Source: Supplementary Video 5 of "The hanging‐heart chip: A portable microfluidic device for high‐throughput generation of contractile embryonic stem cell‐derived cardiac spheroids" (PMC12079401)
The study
The authors build a pipette-operated chip with 50 through-holes, each holding a hanging drop of medium. Mouse embryonic D3 stem cells are loaded, gather into embryoid bodies (spheroids) and are kept for up to 15 days in differentiation medium without LIF, with the aim of obtaining heart muscle cells. Loading densities and culture methods are compared.

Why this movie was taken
It is one of a set showing spheroids grown from different loading densities; this one is listed as 3 x 10^4 cells/mL, with no drug mentioned. It appears to be a transmitted-light colour view of one spheroid in one chip opening; no fluorescent marker is described. The paper gives the hole diameter as 2 mm. No scale bar or clock is visible in the frames supplied. The culture day is not stated for this movie. The methods give 25 frames/s for spheroid videos, but whether this file plays in real time is not confirmed.

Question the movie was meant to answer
Does a spheroid grown at this loading density show any movement of its own, and if so, where and with what timing?

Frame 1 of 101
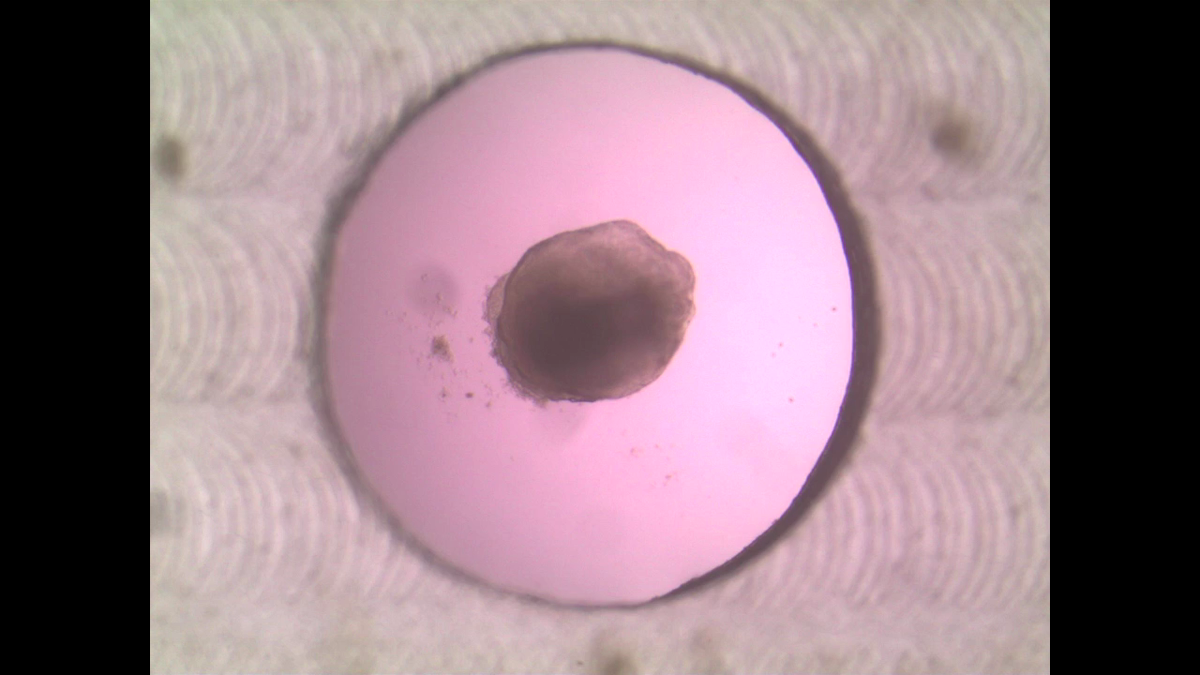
The tissue in this drop is an embryoid body: thousands of mouse embryonic stem cells that settled at the bottom of a hanging drop, stuck to one another through cadherins for want of a surface to attach to, and compacted into one mass. Without LIF, such cells leave pluripotency and form derivatives of all three germ layers. In other embryoid bodies, some mesoderm becomes cardiomyocytes that fire spontaneously; each action potential raises cytosolic calcium, sarcomeres shorten, and gap junctions spread the beat to coupled neighbours. The movie asks whether this spheroid contains such a patch, which would show as repeated, localised shortening that returns to the same resting shape, unlike drift in the drop.

Here the cells have built a single cohesive body, roughly 0.7 mm across if the opening is 2 mm. Its centre blocks most light because the tissue is thick and dense there, and at this size oxygen probably runs short in the core. The thinner, paler lobes along part of the margin suggest uneven growth or regional differentiation, perhaps fluid-filled cysts, but the contrast cannot identify cell types. A ragged fringe and scattered particles on one flank are probably shed or dying cells. One still frame cannot show whether it contracts.

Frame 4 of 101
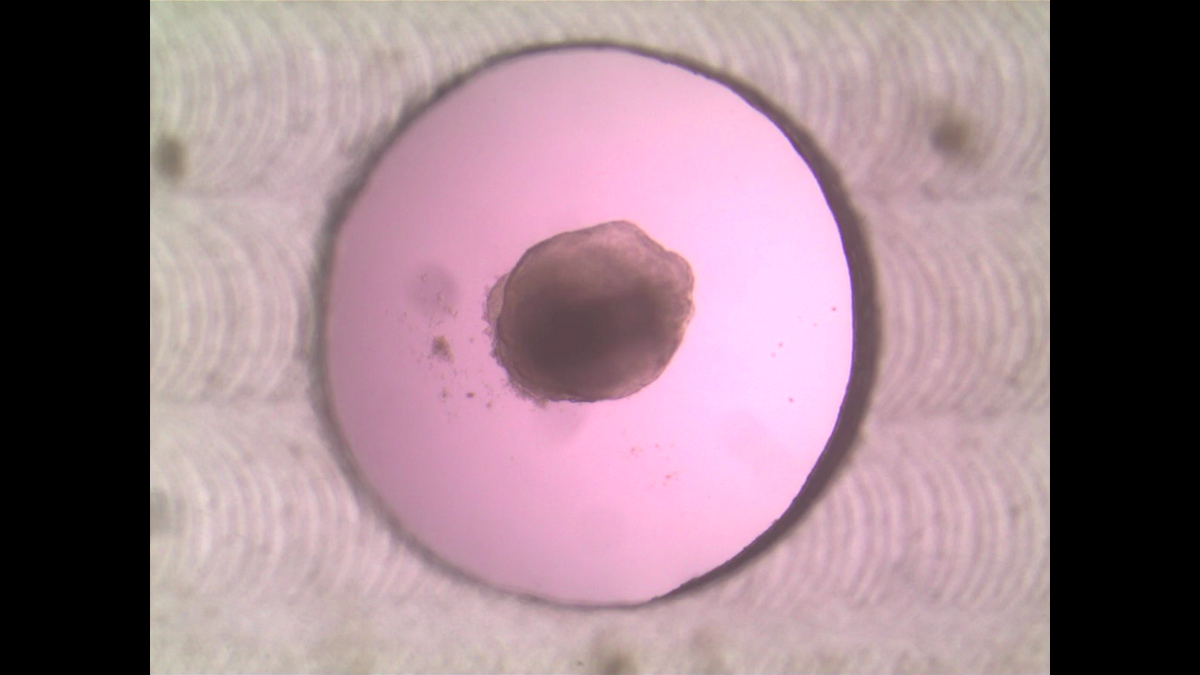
The embryoid body rests for three frames and then moves: in frame 4 the paler lobes step about 4 µm inward, toward the ragged flank, while the shed cells beside that flank step about 4 µm toward the tissue. The two ends converge and the chip rim stays fixed, so neither stage movement nor drift of the whole drop explains it. The shift is under 1% of the tissue's length, easily missed by eye.

The most likely cause is a patch of cardiomyocytes that has fired: calcium enters and is released from stores, sarcomeres shorten, and the pull passes through cell junctions to passive tissue at the margin. Cell migration or rearrangement would be far too slow to act within one frame. A single inward step could still be a jolt of the drop. A beat requires that both ends now spring back to the same resting shape and that the movement recurs.

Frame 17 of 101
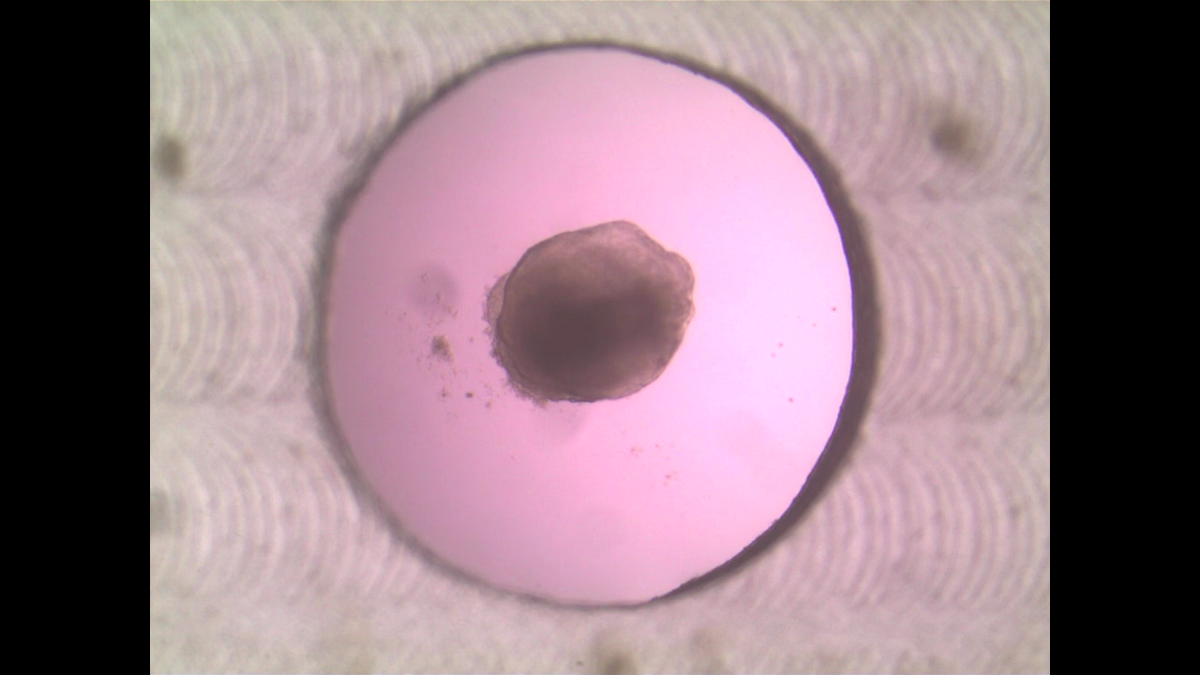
The embryoid body is beating. It has sprung back to its resting shape by frame 5, then pulls in again at frames 7, 9, 12 and 17, each time recoiling by the next frame. The fullest pull, at frame 12, brings the lobes about 4 µm inward and the shed cells about 8 µm toward the tissue, with the lower margin sliding the same way as the shed cells. Recurrence, full recoil and converging ends around a fixed rim are what coupled cardiomyocytes would produce: shortening during each calcium transient, then passive recoil as calcium is cleared and crossbridges detach.

The two ends are not always caught together. At frame 7 the shed cells are far in while the lobes have barely moved; at frame 9 the lobes are in and the shed cells nearly home. Either the pull reaches the two ends at different times, or the shed cells follow with a delay through fluid or strands. Pulls two to five frames apart would be several per second at 25 frames per second, so the file is probably sped up or thinned.

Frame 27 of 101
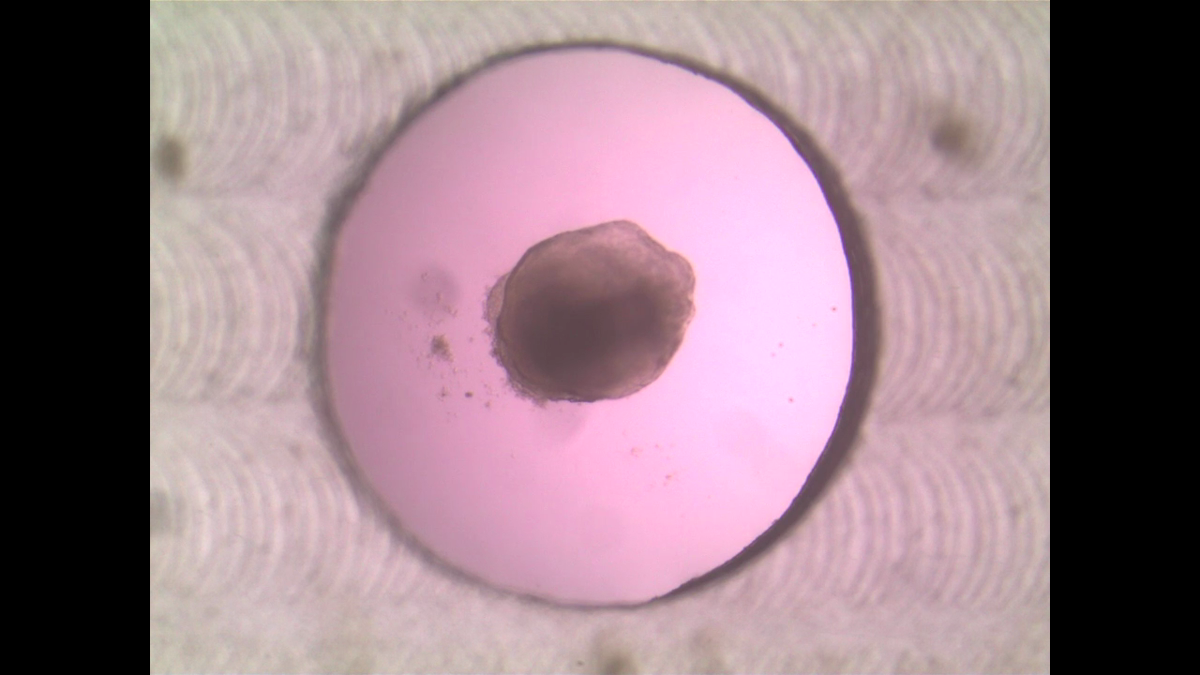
The embryoid body keeps beating, with clear contractions at frames 20 and 25 and a return to rest after each. In both, the lobes move about 4 µm inward, the shed cells move 6 to 7 µm toward the tissue, and the rim does not move. Similar size and direction from beat to beat suggest that the same contractile patch is recruited each time, as gap-junction coupling would ensure.

Between these frames the tissue lies still, so the shortened state is brief compared with the rest. In mouse stem-cell-derived ventricular cardiomyocytes, spontaneous firing depends on L-type calcium channels and sodium-calcium exchange, and is modulated by calcium release from stores and by the funny current (PMC6042741); a similar pacemaker probably sets this rhythm, though nothing here reports it. Each contraction fills only one frame, so its rise and relaxation cannot be followed, and some beats may fall unseen between frames.

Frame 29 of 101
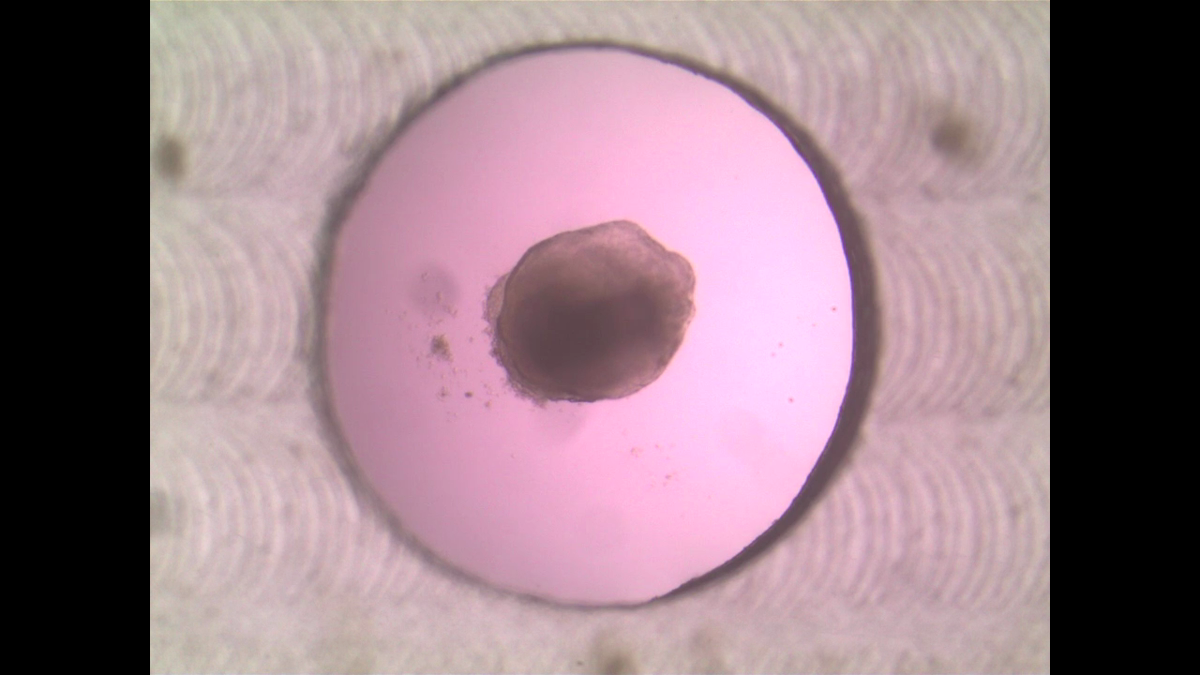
The embryoid body contracts again at frame 28 and is back at rest in frame 29. This pull shows mainly at the ragged flank: the shed cells step about 4 to 5 µm toward the tissue, while the lobes move only about 1 µm. It resembles frame 7, where the shed cells were also far in and the lobes nearly at rest.

That pattern probably marks one edge of the beat, either its start or its end, when the two ends of the tissue are out of step. If a contraction spreads from one group of cardiomyocytes to its neighbours, one end should shorten and relax before the other; shed cells dragged through viscous medium would also lag. One frame per beat cannot tell which end leads. The slight overall dimming at frame 29 includes the surrounding medium and is not a change in the tissue.

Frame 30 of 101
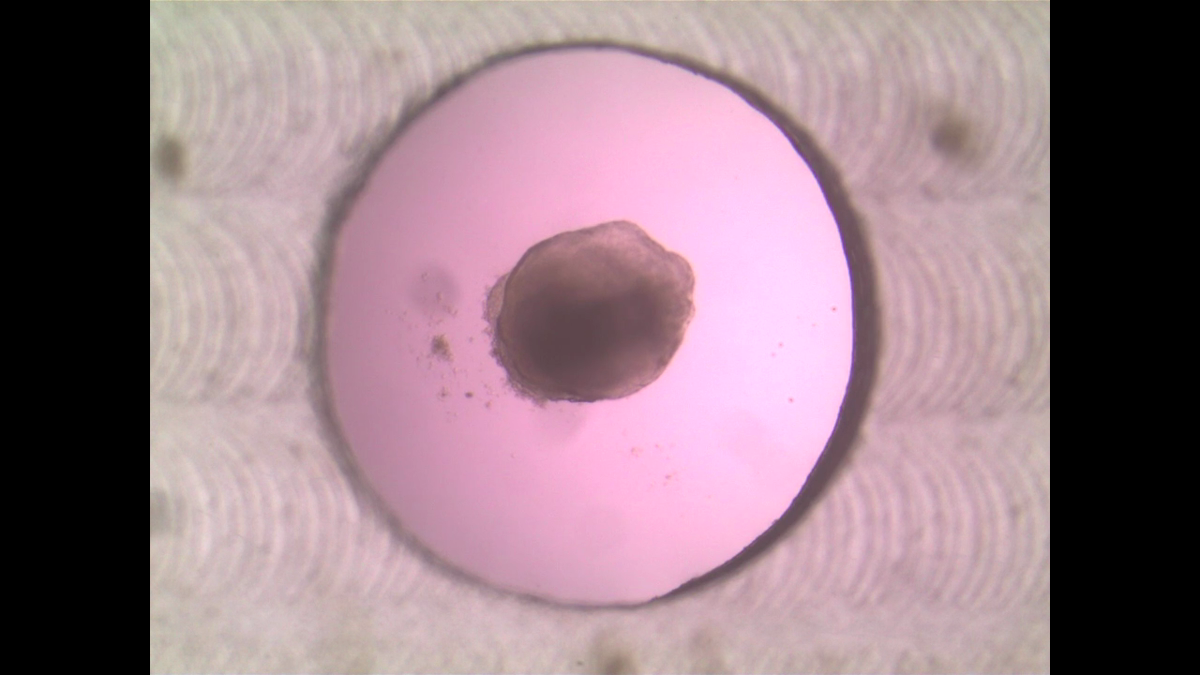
The embryoid body is caught partway through another beat. The lobes have moved about 2 µm toward the ragged flank, while the shed cells have moved only about 1.5 µm toward the tissue. This is the opposite balance to two frames ago, when the shed cells were drawn in and the lobes hardly moved, and the tissue was at rest in between.

So this frame probably belongs to a new contraction, caught at the other edge of its cycle, as frame 9 was after frame 7. Cardiomyocytes there would be either building tension or releasing it; a single frame cannot say which. Two beats within about two frames again mean that the rhythm is fast relative to the frame spacing. The tissue below the small side lobe does not darken beyond the shift in the surrounding medium, so tone adds nothing to the evidence from movement.

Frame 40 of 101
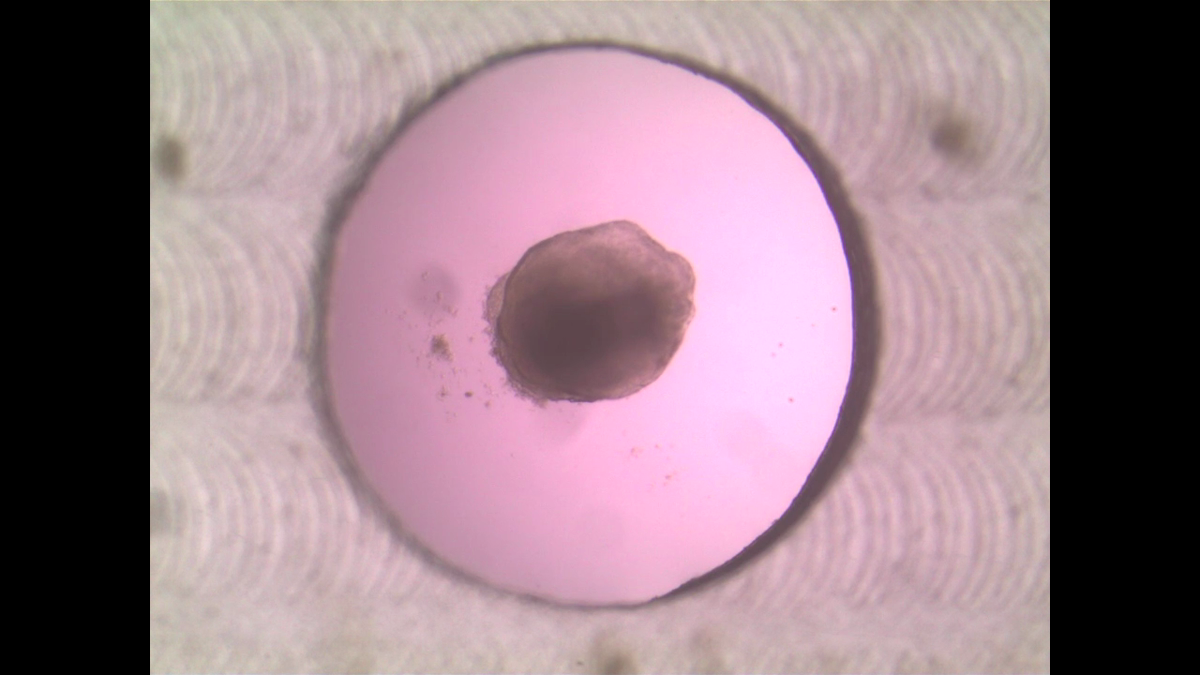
The embryoid body returns to rest after the partial pull at frame 30 and then contracts clearly at frames 33 and 38. The pull at frame 33 is one of the strongest so far: the shed cells move about 8 µm toward the tissue and the lobes about 4 µm inward. At frame 38 both move by roughly 3 to 4 µm, and each pull has recoiled by the next frame.

The difference in size need not mean that fewer cardiomyocytes fired at frame 38. A frame landing partway up or down a contraction would record less movement than one landing at its peak, and the changing balance between the two ends supports this. The resting shape is the same after each beat, as expected when elastic junctions and matrix restore the tissue once crossbridges detach. The rim and the particles below the tissue do not follow the beats.

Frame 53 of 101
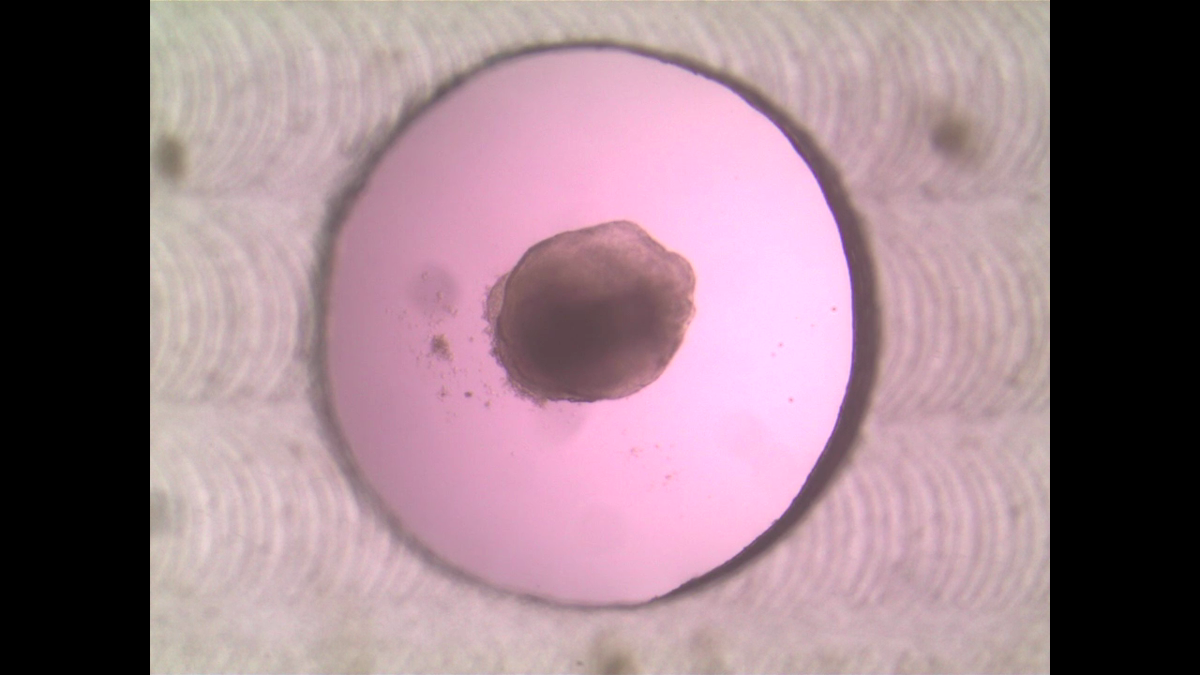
The embryoid body beats repeatedly through this stretch, drawing in at frames 41, 43, 46, 48 and 51 and relaxing after each. The first and third pulls show mainly in the shed cells, the second and fourth mainly in the lobes; at frame 51 both ends are fully drawn in, the shed cells by about 8 µm and the lobes by about 4 µm.

The paired pulls two frames apart, with rest between, are best read as successive beats caught at different phases. The whole pattern so far fits one regular rhythm of roughly one beat every 2.6 frames, with many beats falling between frames. At 25 frames per second that would approach 10 beats per second, implausible when beating foci of other wild-type mouse embryoid bodies average 60 to 70 per minute at days 15 to 16 (PMC5744947). The file therefore probably does not play in real time. Sparse sampling can also disguise the true period, so the rate in beats per minute stays unknown.

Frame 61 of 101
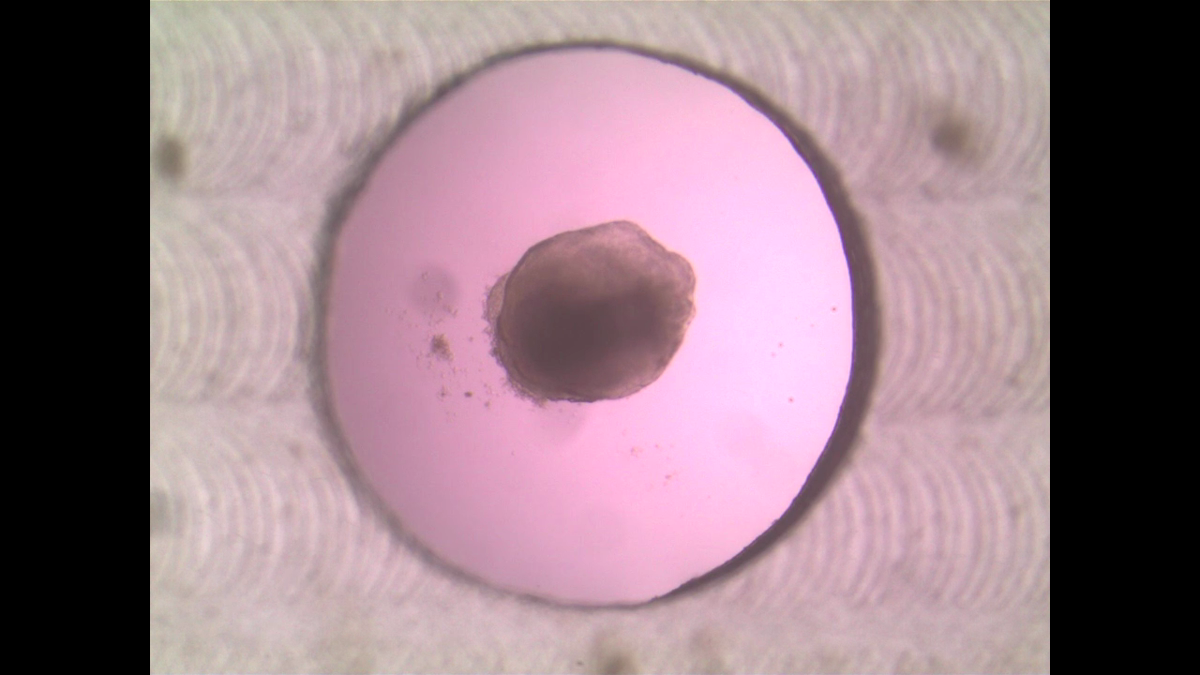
The embryoid body contracts strongly at frames 54 and 59 and rests between. In both beats the lobes move about 4 µm inward and the shed cells 6 to 7 µm toward the tissue. The shortening runs along the line joining the lobes to the ragged flank, taking about 0.6% off the long axis in a full beat, while the short axis hardly changes.

This directional pull suggests that contractile cells act mainly along that line, or that the passive tissue yields most easily there. The opaque core hides where they sit. The shed cells move farther than the ragged margin next to them, so they are probably carried by fluid drawn toward the tissue or tied by strands to more mobile tissue at another depth. They return with each relaxation, which fits elastic strands and also slow viscous flow, which reverses when the wall that drives it reverses.

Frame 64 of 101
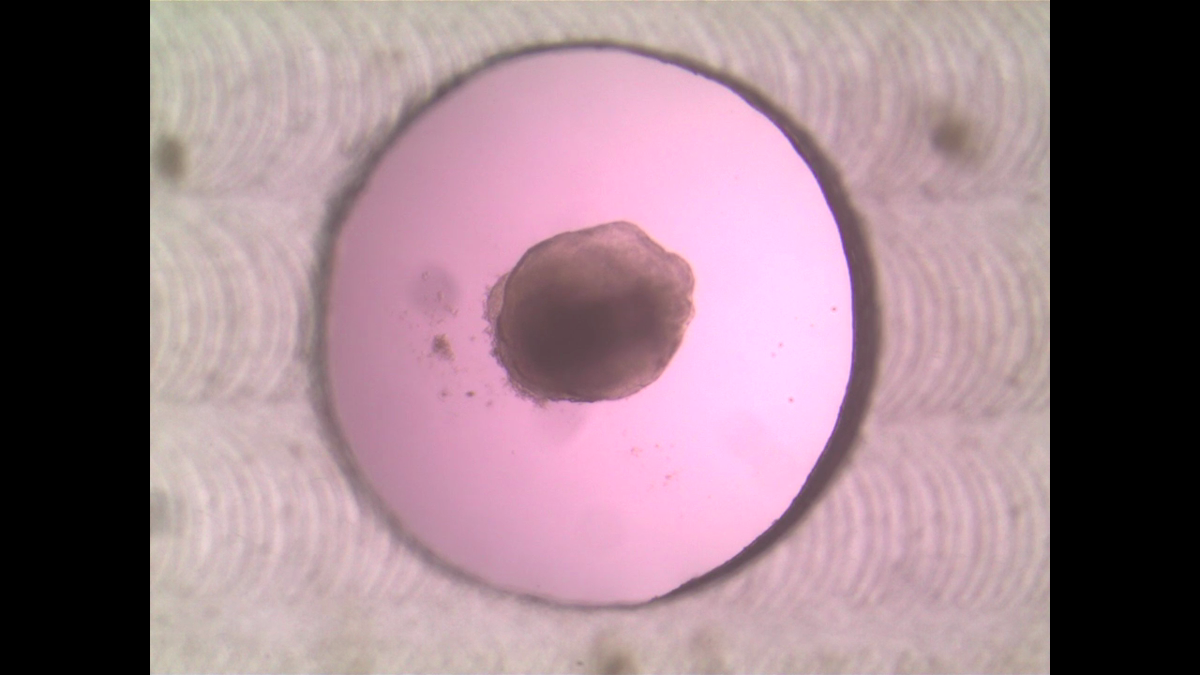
The embryoid body contracts at frame 64 after resting at frames 62 and 63. The shed cells shift about 7 to 8 µm toward the tissue and the lobes about 4 µm inward from the other end, while the chip rim and the particles below the tissue stay put. This matches the earlier full beats in size, site and direction.

A group of coupled cardiomyocytes is shortening and pulling the passive margin with it. The visible beats at frames 54, 59 and 64 are five frames apart, but a regular rhythm of about two beats per five frames would give the same view if every second beat fell between frames. The even spacing is therefore partly set by how the beat lines up with the frames and cannot be read directly as the pacemaker's interval.

